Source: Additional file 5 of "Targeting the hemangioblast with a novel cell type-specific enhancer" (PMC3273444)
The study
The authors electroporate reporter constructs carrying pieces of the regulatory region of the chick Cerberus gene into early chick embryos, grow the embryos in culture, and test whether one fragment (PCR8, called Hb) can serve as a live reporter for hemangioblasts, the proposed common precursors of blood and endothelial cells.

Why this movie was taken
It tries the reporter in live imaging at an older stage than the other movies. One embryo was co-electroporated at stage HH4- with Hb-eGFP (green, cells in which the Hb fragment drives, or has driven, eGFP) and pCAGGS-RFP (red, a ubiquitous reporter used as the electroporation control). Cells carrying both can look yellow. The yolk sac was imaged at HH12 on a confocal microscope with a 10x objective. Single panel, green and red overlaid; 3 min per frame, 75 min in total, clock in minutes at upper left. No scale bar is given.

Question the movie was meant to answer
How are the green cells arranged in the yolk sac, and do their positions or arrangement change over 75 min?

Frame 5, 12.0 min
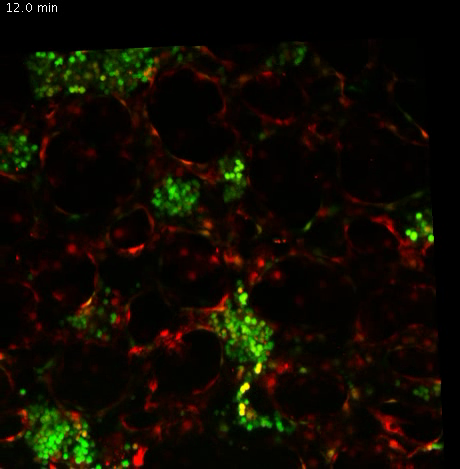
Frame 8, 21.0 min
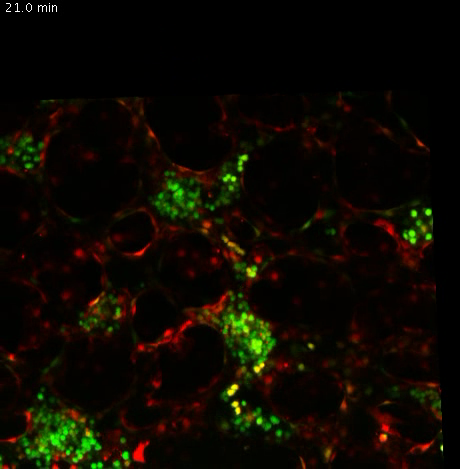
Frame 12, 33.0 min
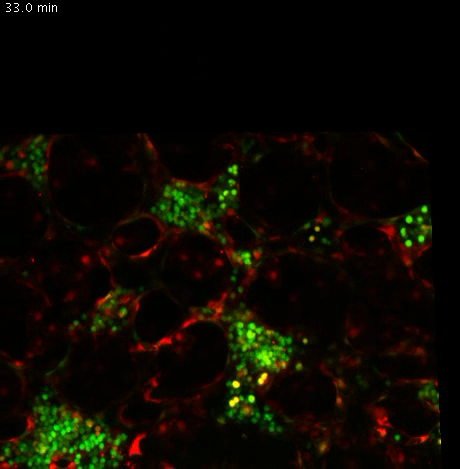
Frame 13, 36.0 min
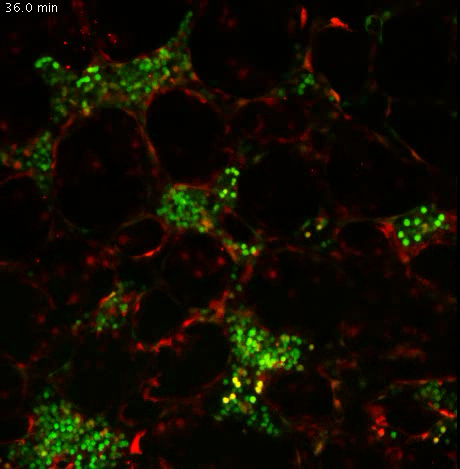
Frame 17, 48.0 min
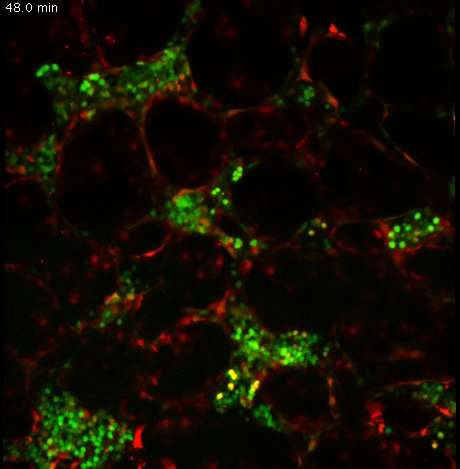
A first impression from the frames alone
A double-positive pair pauses, probably jumps to a distant junction, then lodges for the rest of the movie. Seen: a beaded double-positive streak at 21 min, two round double-positive cells at its upper end at 24 min, one cell and a shorter streak at 27 min, both places empty at 30 min, and two cells of similar eGFP and RFP balance at the distant junction from 30 min. Nearby island cells move only about a cell width per frame. Inference: if it is the same pair, this is stop, go and lodge transport by intermittent fluid movement, far faster than crawling. Identity rests on reporter balance alone.

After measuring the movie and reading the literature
Two blood cells jump along a vessel, then stay
In one three-minute interval, two early blood cells in a chick yolk sac vanish from one spot and two alike appear at the next vessel junction, probably the same pair swept along, and they stay nearby as fast movement dies down across the field.

Two things cannot be settled here. The cells were never caught in mid-channel, and no heartbeat, flow or depth record exists. Identity and cause are therefore inferences about one pair, in one embryo and one frame interval.

The observation itself is sound. A beaded yellow streak lies in the strand at 21 min, two round cells at its upper end at 24 min, one cell and a shorter streak at 27 min. At 30 min both places are empty and two cells stand at the next junction, 83-90 px away. Tissue drift is about 1 px over the whole movie.

Is it the same pair? Raw colour says no, 1.3 against 1.0, but the strand has a red background. Subtracting it gives 0.99-1.12 and 1.01-1.11. A strict search of the central field found one loss, the strand streak, and three gains, two being the junction pair. A looser search found three losses and five gains; the extra ones lie in crowded islands. A further test of how distinctive the colour is failed its own control and is discarded. A dark lumen joins the two places, a beaded red object was caught in it at 12 min, and one arriving cell has a tail. I put identity at about 80%; replacement from another depth or vessel is the main rival.

Flow is the natural carrier. The beads are probably one cell caught several times within an acquisition, though the settings are not reported. Assuming 8-10 um cells, speed was at least 0.8-1 um/s. Published chick yolk-sac flow at slightly older stages spans 1 um/s to 1 mm/s, so nothing unusual is needed.

'Lodges' must be narrowed to 'stays nearby'. The cells shift by up to 12 px in a frame and become still only near the end. Meanwhile fast transients fall across the field from 125-293 px per frame at 9-30 min to 0-2 after 63 min, while inserted streaks are recovered equally early (33 of 55) and late (54 of 83). Falling flow or a slow pocket may hold the cells; attachment is not shown. An earlier green pair also stopped at this junction.

In the single HH10-11 movie the same detector finds almost nothing, though it recovers 88 of 103 inserted streaks. That fits less flow at the earlier stage but is one embryo against one.

The source paper already presents this file as blood cell flow at HH12. What is left is one cell pair's probable itinerary and the unexplained calm: a modest case of a known process.

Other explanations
1. Different cells from another vessel or depth, the strand pair leaving the stack: about 18%. For: 3-min sampling, about 20 double-positive peaks per frame, other losses and gains in islands. Against: two-for-two coincidence outside islands, net colour, direct channel.
2. Focus, drift or registration artefact: about 2%. Walls stay within about 1 px; the one large frame change (6.5) is at frames 12-13, after arrival.
3. Active migration: under 5%. It would need about 28-30 px/min and does not readily give single-frame beaded streaks.
Why they stay (cause untested): general fall of flow (slowing heart, cooling, light damage, jamming) about 50%; a local slow pocket most of the rest; specific adhesion about 10%. For adhesion: 2 pairs stop at this junction. Against: cells keep moving, and motion fades everywhere.

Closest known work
PMC3273444 (source; opened): nearest, as it reports blood-cell flow in this very movie. Left as new: one pair's itinerary with a lower-bound speed, and the field-wide fading of fast movement.
PMC4019654 (opened, passages): chick yolk sac flow by micro-PIV at HH13+ to 17+, heartbeat from about HH10, mean velocities 1 um/s to 1 mm/s with red cells as tracers. Same tissue; our lower bound is near its bottom end. Differs: older, no individual cells that stop in the passages read.
PMC4138559 (opened, passages): mouse yolk sac review; blood cells enter circulation after heartbeat onset, labelled erythroblasts tracked at up to 120 frames/s. Other species.
PMC5850097 (opened, passages): same group's later work; no flow analysis in the passages read.
PMC2939056 and PMC7478591 (quail vascular imaging): search openings only, not opened.

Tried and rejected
Raw R/G as an identity test: misleading because of the strand's red background. Annulus-subtracted colour as a selectivity test: failed, it did not pick out the junction pair itself, so not used. Drift or the frame 12-13 discontinuity as cause of the jump: rejected. Bleaching or lost detection as cause of the late calm: not supported; mean red is flat and mean green rises, sharpness falls only from about 11-12 to 10, and injected-streak recovery is the same late as early; that recovery is only 60-65%, so absolute counts are underestimates. Missing streaks in Additional file 4 as mere insensitivity: rejected (88 of 103 recovered), though embryo, construct (PCR2), stage and display differ. Eight searches found no paper on individual chick erythroblasts hopping and stopping at HH12; many hits were off-topic, so this is weak evidence.

